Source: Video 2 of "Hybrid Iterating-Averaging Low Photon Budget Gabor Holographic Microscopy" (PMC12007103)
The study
The authors develop a computational method for label-free quantitative phase imaging with digital in-line holography, and compare three reconstruction algorithms (GS, iterative; GA, averaging; IGA, a hybrid of the two) at high and low light doses.

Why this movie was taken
It is the high-photon-budget recording (4 ms camera exposure) of live human spermatozoa, reconstructed with IGA. There is no stain or fluorescent marker: grey level reports optical phase delay, which depends on optical thickness; the paper does not say in the text which way the grey scale runs. Each frame is computed from three holograms (450, 532 and 635 nm) taken in one shot by a colour camera on an upright microscope with a 20x objective. Single panel, 300 frames at 90 fps, about 3.3 s in all; the printed clock appears to read seconds:hundredths. Scale bar 20 µm. Ring-like diffraction patterns (twin image) and grainy camera noise are known possible artefacts of this kind of imaging.

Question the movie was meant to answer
How do moving sperm, their tails and the background look in phase images reconstructed this way at the longer exposure?

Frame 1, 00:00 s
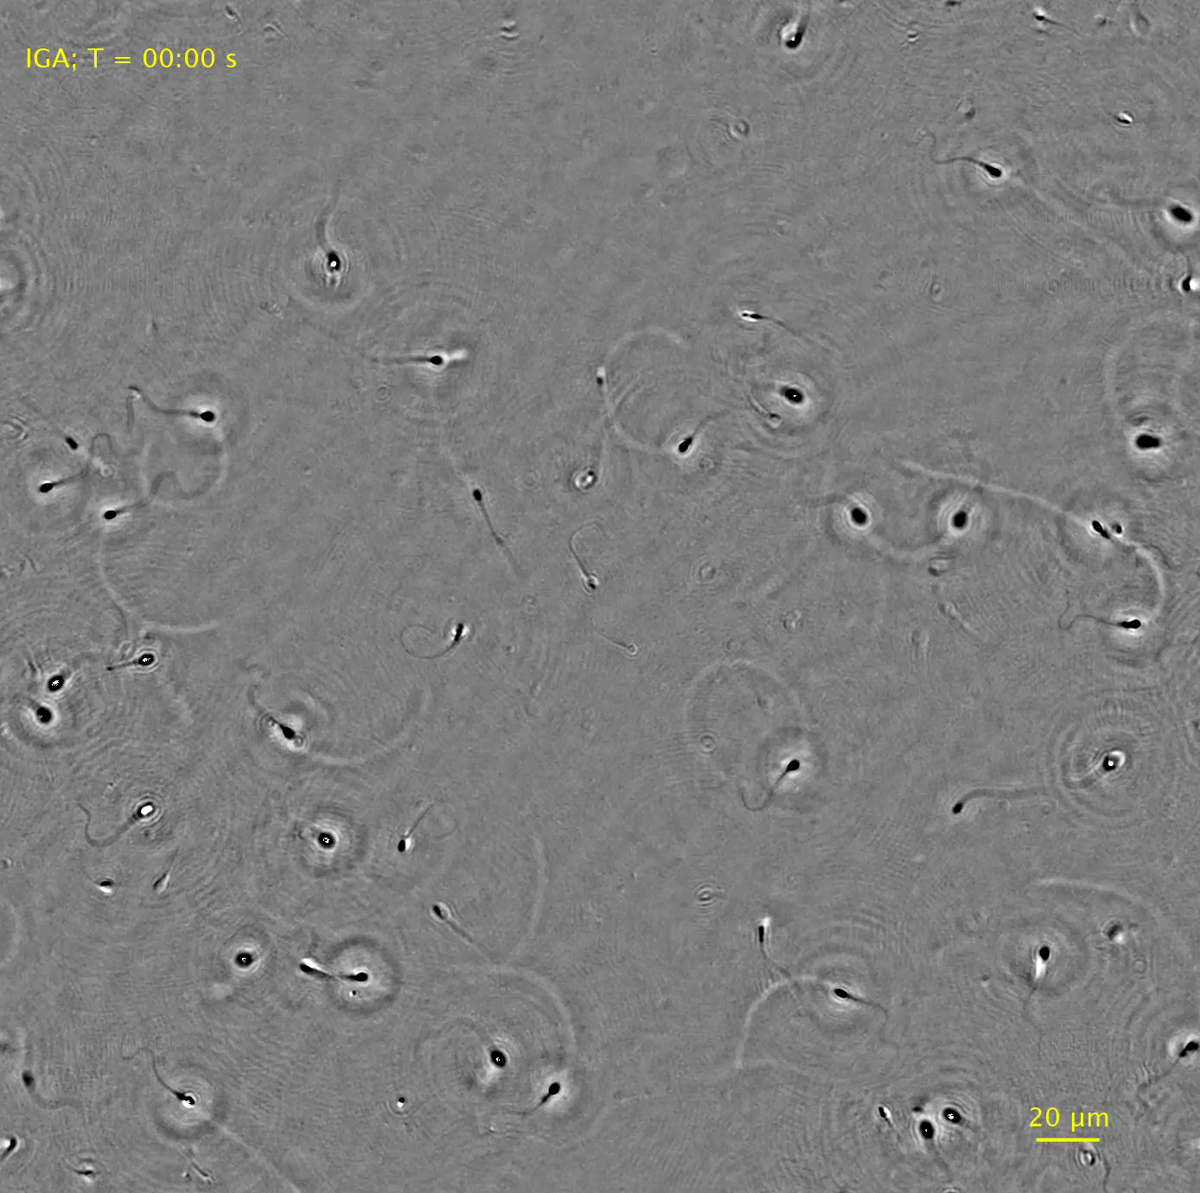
These are live human spermatozoa, each a compact head packed with condensed DNA, a mitochondria-bearing midpiece and a long, thin flagellum. In motile sperm generally, dynein motors slide the axoneme's microtubules to send bends toward the tail tip, pushing the cell head-first through fluid where viscosity dominates. Beats are typically around 10-20 Hz, so 90 fps should resolve them. The movie tests whether label-free phase imaging at the longer exposure can follow both parts: the head, with its large optical thickness, and the flagellum, whose phase delay is weak.

Several dozen sperm lie scattered, mostly singly, pointing in many directions with no shared heading. Heads stand out strongly, whereas many flagella are only partly visible, probably because they are thin and leave the focal plane. Some are clearly bent, as expected of beating, though a still cannot prove motility. Ringed heads, some bright-centred, probably belong to cells at other depths.

Broad pale arcs, some longer than a flagellum, extend ahead of several heads, opposite the tail. They are probably not cell structures but residues of background averaging over the recording, tracing where these sperm will swim. If so, many paths will curve; later frames can test this.

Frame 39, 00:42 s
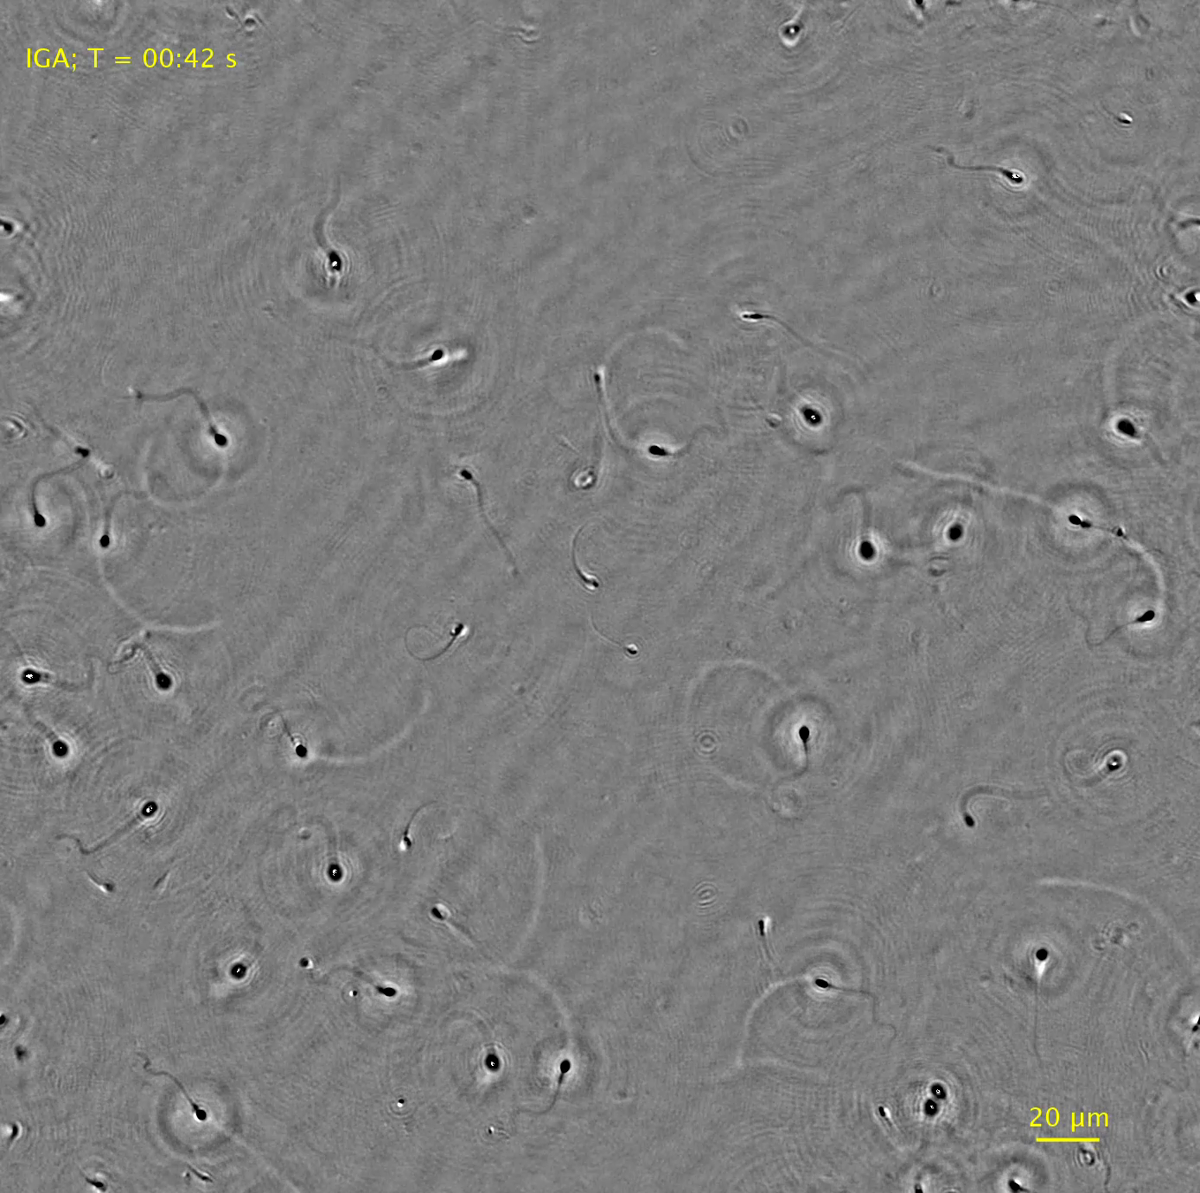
Many sperm are now demonstrably motile: dynein-driven flagellar bending pushes them head-first, with several heads advancing roughly 7-12 µm in 0.42 s, or about 15-28 µm/s net. Their tails take new shapes between moments, as continued beating requires. Neighbours move in different directions, with no sign of a shared drift that could carry them passively.

Several advancing heads enter the pale arcs, which stay in place, supporting the idea that these are path residues and that many paths curve. An asymmetric beat or nearby surface could cause this turning; the frames do not separate the two.

Other sperm stay put. A C-shaped one near the centre bends and straightens its flagellum about six times a second around a fixed head, so it is probably attached rather than immotile. One with a looped tail changes shape only slowly. Others bend their flagella with little head progress, probably because they are attached or beating ineffectively. Some heads switch between bright-centred and dark, probably as flattened heads roll or change depth, with reconstruction effects also possible.

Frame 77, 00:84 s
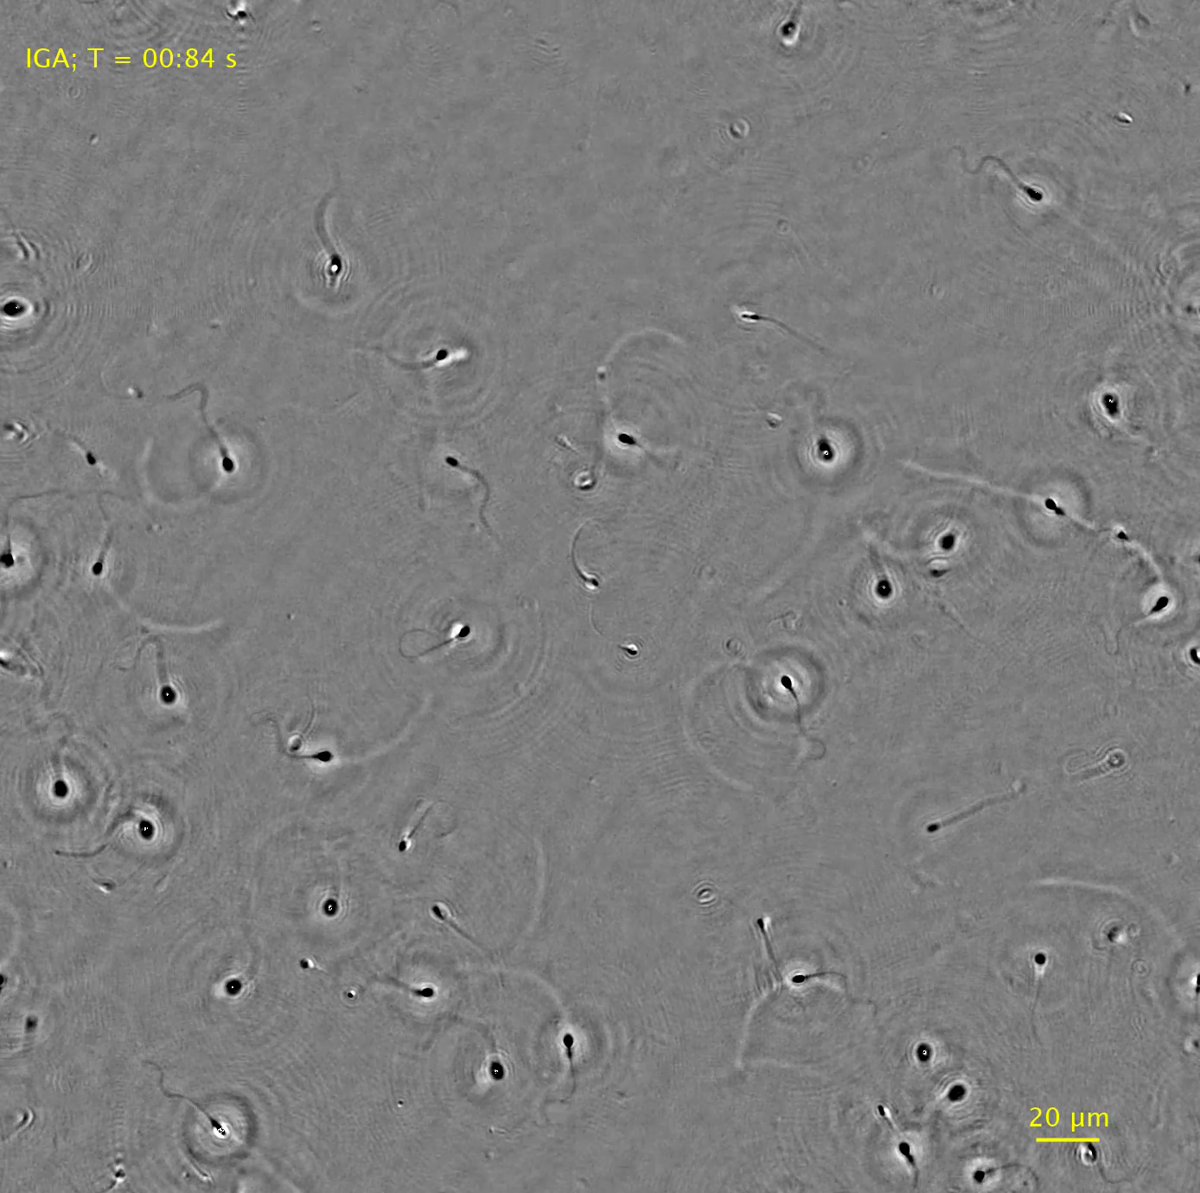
The motile sperm keep swimming along largely predictable courses, so their beat patterns are probably steady over this interval. Most movers cover about 6-13 µm in 0.42 s. One fast cell right of centre covers about 17 µm as its head turns from its original heading into the start of its pale arc. All swimmers jump together at about 0.84 s, so a few frames were probably not recorded, and its apparent 40 µm/s is an upper bound. Others also advance along their arcs, strengthening the path-residue reading and showing that the turning persists.

Two heads that lay almost touching at the lower right have separated to about 16 µm, so they were passing each other, perhaps at different depths, rather than bound together. Another sperm, with its flagellum hooked behind the head, swings onto a new heading, its tail now nearly straight; a large asymmetric bend could have driven this.

A sperm at the upper left bends its flagellum around a nearly fixed head, as a tethered cell would. The C-shaped one near the centre has the same shape at both ends of this interval, but bends and straightens several times in between, so it is anchored and beating rhythmically. The looped cell's loop has narrowed and its head shifted slightly, so it too is active, though slowly.

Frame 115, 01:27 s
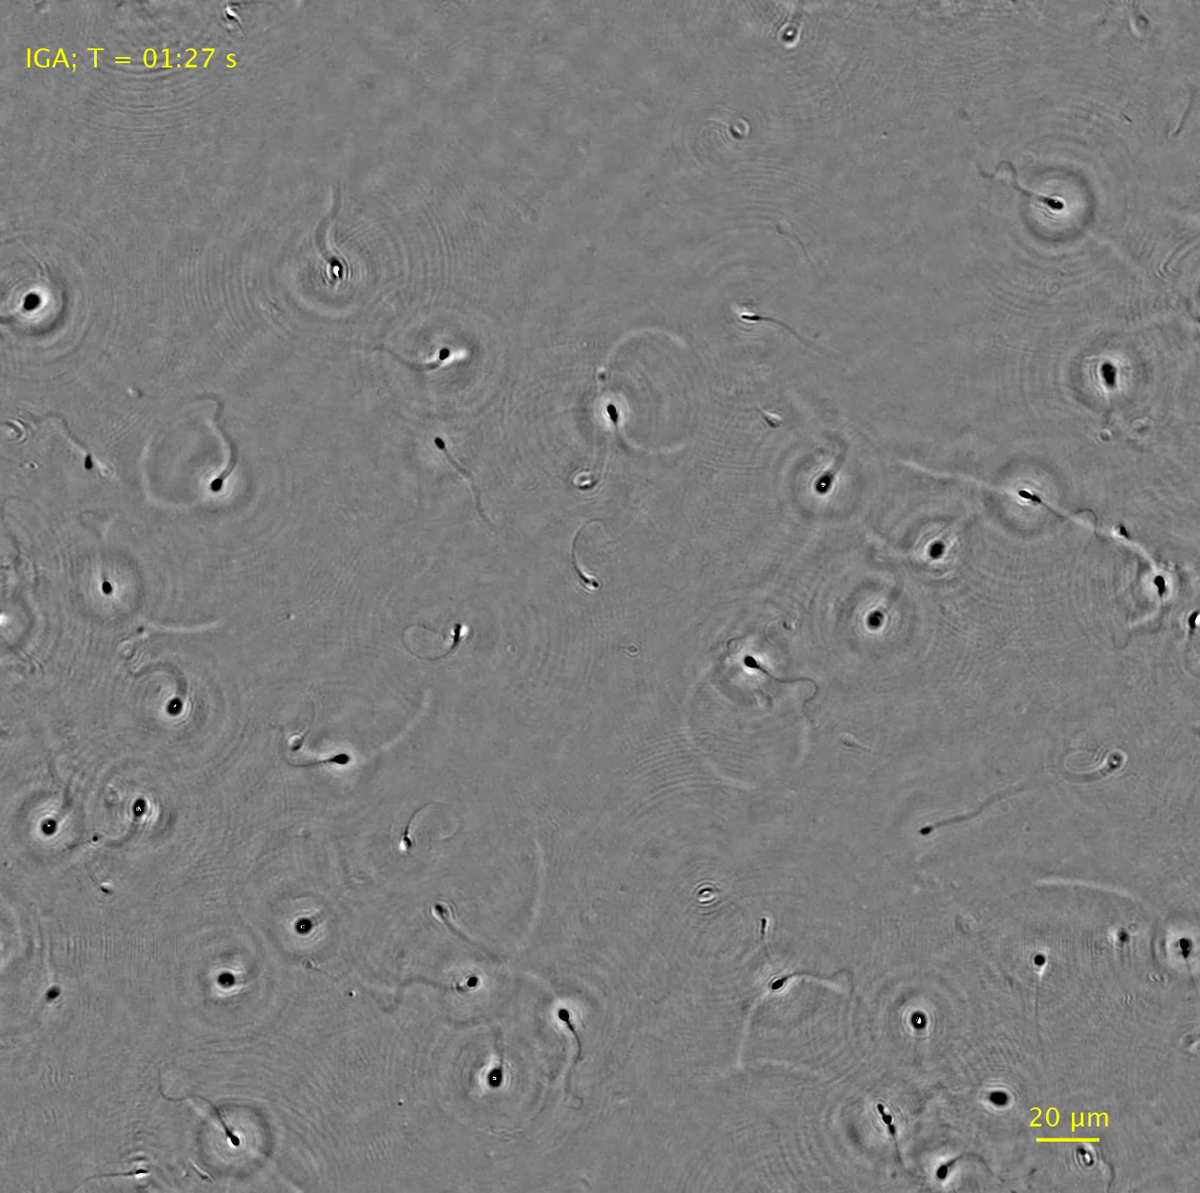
The sperm keep swimming on curved tracks, and neighbours now clearly turn in opposite senses. Just above the C-shaped cell, one rotates clockwise from swimming sideways to swimming upward over about 9 µm, with a pale trail behind it and its arc ahead outlining much of a circle roughly 35-40 µm across. To its lower right, another covers about 13 µm while turning anticlockwise into its own arc. Opposite turns argue against a single surface steering every cell the same way. These two both show compact heads and clear flagella, so they probably lie at similar depths; differing beat asymmetry, or opposite faces of the head turned upward, is more likely for this pair. In mouse sperm that do not roll, the upward face sets the circling sense (PMC4354980).

A slower swimmer at the lower left rocks its head from side to side as it advances about 6 µm, the expected recoil to flagellar bending.

At the lower right, one sperm closes on a stationary head until they nearly touch, though their depths may differ. The looped cell's head swings and its loop reopens, so its flagellum is active, with a slow cycle of about a second. The C-shaped cell keeps bending and straightening around its fixed head.

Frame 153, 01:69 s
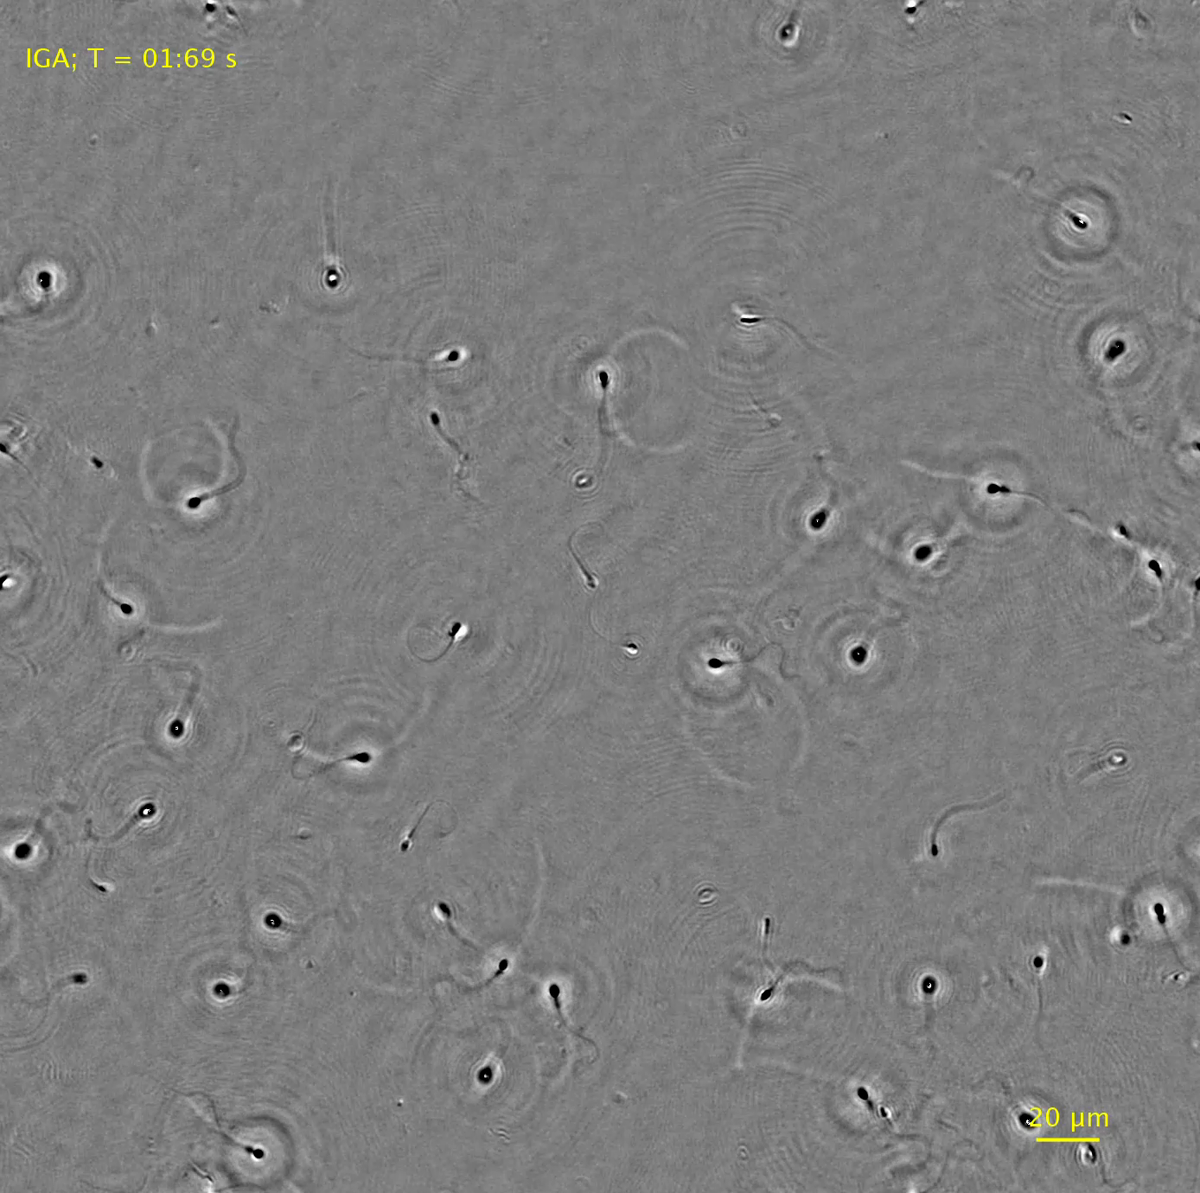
The swimmers keep up propulsion and their individual turning senses: many advance another 8-14 µm, or at most about 20-33 µm/s, since all cells jump together around 1.5 s where frames were probably missed. The cell above the C-shaped sperm climbs about 11 µm toward the next stretch of its arc, while the one to its lower right covers a similar distance and keeps veering anticlockwise. Such persistence suggests a stable beat bias in each cell, though nearby surfaces could still contribute.

At the lower right, the sperm that nearly touched a stationary head has moved on about 9 µm past it, so it did not stick; the two probably lay at different depths or made only brief contact.

Several swimming heads alternate between dark and bright-centred within this interval, favouring rolling of the flattened head over slow depth change, although reconstruction may contribute. One stuck sperm instead keeps its bar-like, probably edge-on head throughout.

The C-shaped cell's flagellum is caught straightened near its fixed head, the other extreme of the rhythmic bending it has kept up from the start, so this is one phase of a beat in an anchored cell.

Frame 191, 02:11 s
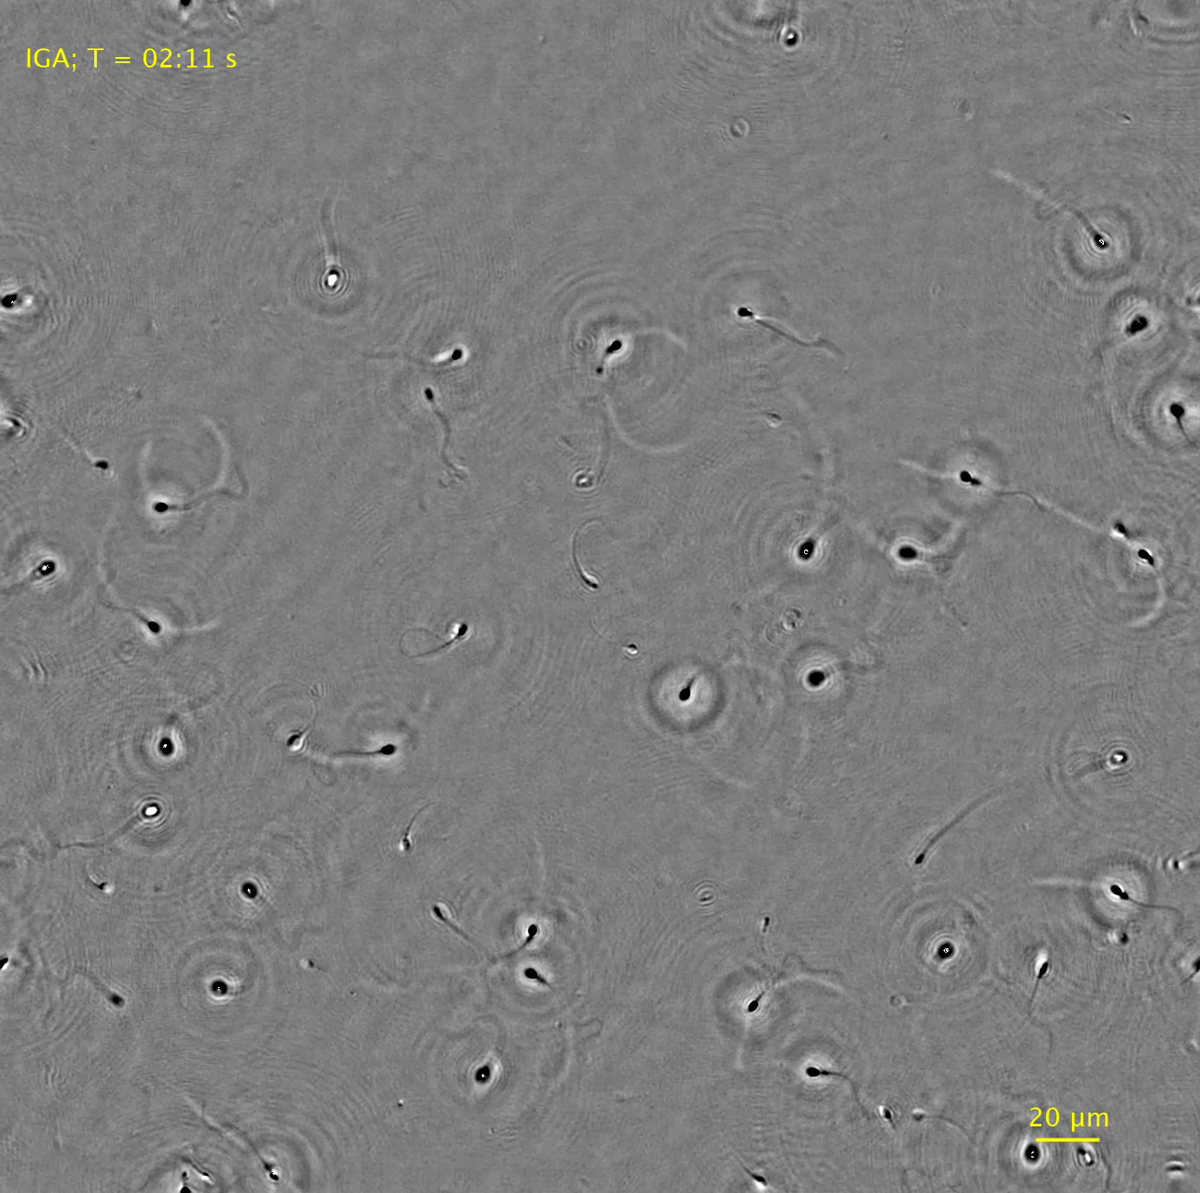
The stuck sperm with the bar-like, edge-on head turns, and its head becomes a compact oval, with a wave along the flagellum now clear behind it and almost no net travel. The change spans roughly 0.07 s of clock time around 1.9 s, but every cell jumps at the same moments, so frames were probably missed and the turn took somewhat longer. It persists afterwards, so the flattened head probably rolled about its long axis. A shift in depth could contribute, but the cell is evidently still active rather than rigidly fixed.

Swimmers keep their turning biases. The cell above the C-shaped sperm climbs about 10 µm and begins veering right, clockwise, while its lower-right neighbour advances about 13 µm and swings anticlockwise from leftward to downward-left. Another follows a nearly straight pale track, showing that bias varies between cells.

A slower sperm further right advances only about 5 µm as its flagellum unfolds from a hook through a wave to nearly straight, consistent with bends travelling tipward. The C-shaped cell curls and straightens repeatedly around its anchored head.

